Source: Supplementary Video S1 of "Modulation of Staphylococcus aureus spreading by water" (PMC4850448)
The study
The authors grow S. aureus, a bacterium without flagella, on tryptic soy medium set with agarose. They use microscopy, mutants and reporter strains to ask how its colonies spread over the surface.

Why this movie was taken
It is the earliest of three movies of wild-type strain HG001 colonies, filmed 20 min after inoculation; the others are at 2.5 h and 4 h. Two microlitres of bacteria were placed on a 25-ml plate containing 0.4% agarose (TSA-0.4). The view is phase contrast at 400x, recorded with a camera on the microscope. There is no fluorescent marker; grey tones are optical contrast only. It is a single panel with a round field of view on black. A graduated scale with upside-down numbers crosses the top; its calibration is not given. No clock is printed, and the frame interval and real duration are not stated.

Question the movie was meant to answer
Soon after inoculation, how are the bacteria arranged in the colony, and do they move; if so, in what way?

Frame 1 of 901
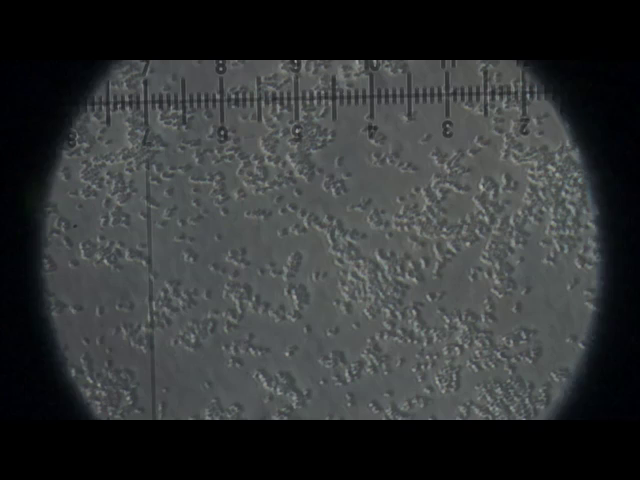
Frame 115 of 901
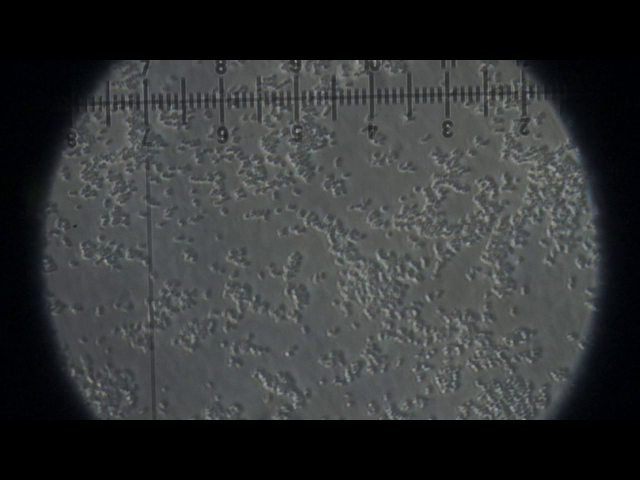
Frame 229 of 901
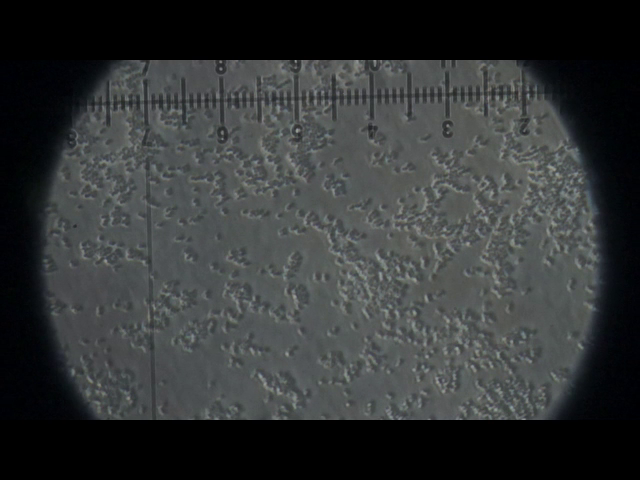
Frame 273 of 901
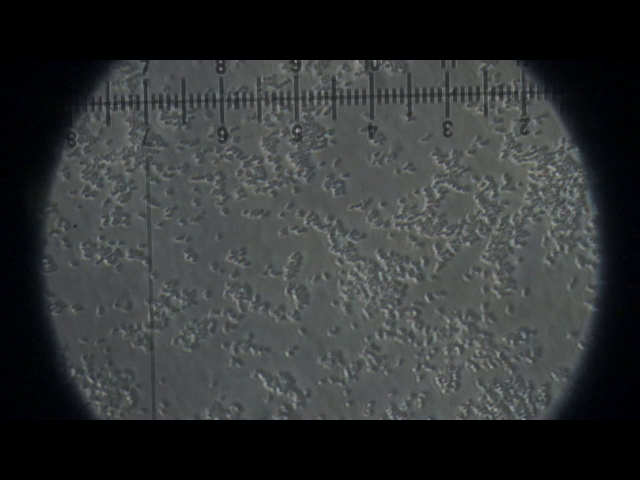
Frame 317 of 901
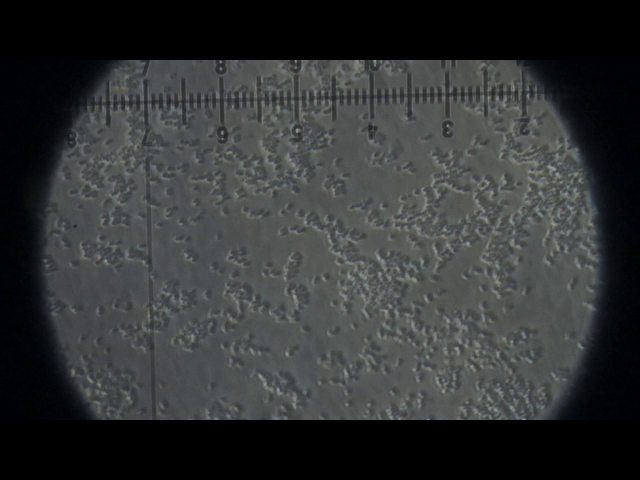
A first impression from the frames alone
The scattered cover seems to coarsen into denser clumps and clearer gaps. Compared with the first frames, the late frames show a loose patch in the sparse area as a tighter elongated clump, nearby cells as curved chains, and some bare areas with fewer lone cells. If real, cells join groups more often than they leave. Brownian motion alone would not favour joining, so attraction or sticking is needed: capillary forces through the film or adhesive walls are candidates. It would mean that the colony first gathers before it spreads. This is a visual comparison, not a count.

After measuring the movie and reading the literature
Early colony shuffles locally but barely clumps
In one movie taken 20 minutes after plating, Staphylococcus cells rearrange in places, but counts and tracking show almost no net gathering; instead 146 of 519 tracked cells creep slowly one way while another 146 stay put.

What could not be tested comes first. There is one 20-min movie, with no clock, killed cells or mutants, so no cause can be proved, and fewer than half of the detected bodies (519 of about 1,126) could be followed throughout.

The reader saw scattered staphylococci seem to gather into clumps with clearer gaps, and proposed attraction or sticking. Some places do change: a loose patch ends as a longer clump touching its neighbour. But its 11 tracked members did not draw together, the bare areas named do not clear, and a third gap partly fills.

Across the field, contrast-adjusted counts of isolated pieces (28.4 to 28.9) and void area are unchanged. Fixed thresholds show growing gaps, but dimming the first frames by the measured 7% gives at least as much. Among 519 bodies followed throughout, close pairs are flat (1528 to 1530), whereas an imposed 5% contraction gives 1568. Removing jumpy tracks changes nothing (916 to 917 in 393 bodies).

Several measures lean the other way: components fall from 65.5 to 59, the widest gap grows, close neighbours rise about 5%, and joins exceed leaves, 13 to 8 over the whole movie and 27 to 16 over 300-frame steps. Neither excess is beyond chance (p 0.38, 0.13). A small net joining is therefore not excluded; a colony that first gathers before it spreads is not supported.

What is seen instead is a mixed population. Of 519 tracked bodies, 146 moved left more than 2 px, 25 right, 61 up, 39 down, and 146 stayed within 1 px. Bodies creeping in the first half kept creeping in the second (125 bodies, 86% still left); bodies held in the first half stayed held (139, 1% creeping later). Patch correlation agrees and mirrors when reversed. Shifts do not follow sharpness, against a focus artefact. Creepers passing and meeting held bodies can reshape patches without net coarsening. That a thin water film carries them is inference; evaporation and gel movement remain open.

The 2.5 h and 4 h movies do not coarsen but are not like-for-like.

The source text, supplement and every figure with a 20-min condition (Figs 3-6) report sparse, attached, oscillating cells then, and drift only from 2.5 h. The nearest known result is the source's own passive drift beside stuck cells; what is left is that a slower version appears at 20 min in one movie. Interest is low. Repeat fields with beads, killed cells and a clock would settle it.

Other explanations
1. Attraction or sticking with true coarsening. For: close neighbours +3 to +6%, components 65.5 to 59, widest gap grows, joins exceed leaves at every step (13 v 8, 27 v 16; p 0.38, 0.13). Against: lone bodies do not fall, tracked pairs flat (n=519 and 393), named gaps do not clear, loose patch does not contract. A small effect about 0.12; the strong reading, that the colony gathers before it spreads, about 0.03.
2. Contrast, focus or compression alone. For: 7% contrast fall, smoother frame 1, and the absolute-threshold gap gain is reproduced by contrast loss. Lateral image shift from defocus was tested: shift is unrelated to sharpness change (rho 0.06, p 0.16), and held and creeping bodies lie side by side. About 0.06 alone; likely a contributor.
3. Camera or stage drift. Ruler 0.1 px or less only fixes the eyepiece scale; the decisive point is that 146 held bodies stay still while 146 creep. Whole-scene shift at most 0.35 px and returns. About 0.01.
4. Division filling clumps. Duration unstated; detected count rises 3-5%, which may be detection. About 0.03.

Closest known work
Nearest: PMC4850448, the source (opened). Same: passive carriage by water, and stuck cells beside drifting ones, at 2.5 h. Left as new: a slow, persistent one-way creep of 146/519 tracked bodies beside 146/519 held ones already at 20 min, in one movie.
PMC3436756 (opened, keyword passages): FnbpA, FnbpB, ClfA and ClfB, implicated in cell-cell interaction, counteract colony spreading. Same: stickiness related to spreading. Differs: mutant spreading assays, no live early gathering in passages read.
PMC4683532 (opened, keyword passages): slime-held comet aggregates after 8-12 h; lists Brownian motion and fluid carriage as passive movement. Differs: later, larger structures.
PMC4613199 (not opened; abstract opening only): bead-traced film flow in a B. subtilis swarm.
Searches for capillary gathering of non-motile cells in thin films found no direct match.

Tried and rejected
Absolute-threshold gaps grow but contrast loss reproduces this. Minima counts depend on contrast and weak thresholds mark halo spots, so fixed-number counts and tracked pairs were preferred. Area-weighted clump size grows at low thresholds (2.4e4 to 3.7e4 px) through merging of giant components, but not at the highest threshold; it is evidence for merging that I do not rely on. Two scripts failed and were redone. Camera drift and defocus shift were tested and rejected as the cause of creep. Link swaps tested by dropping jumpy tracks.

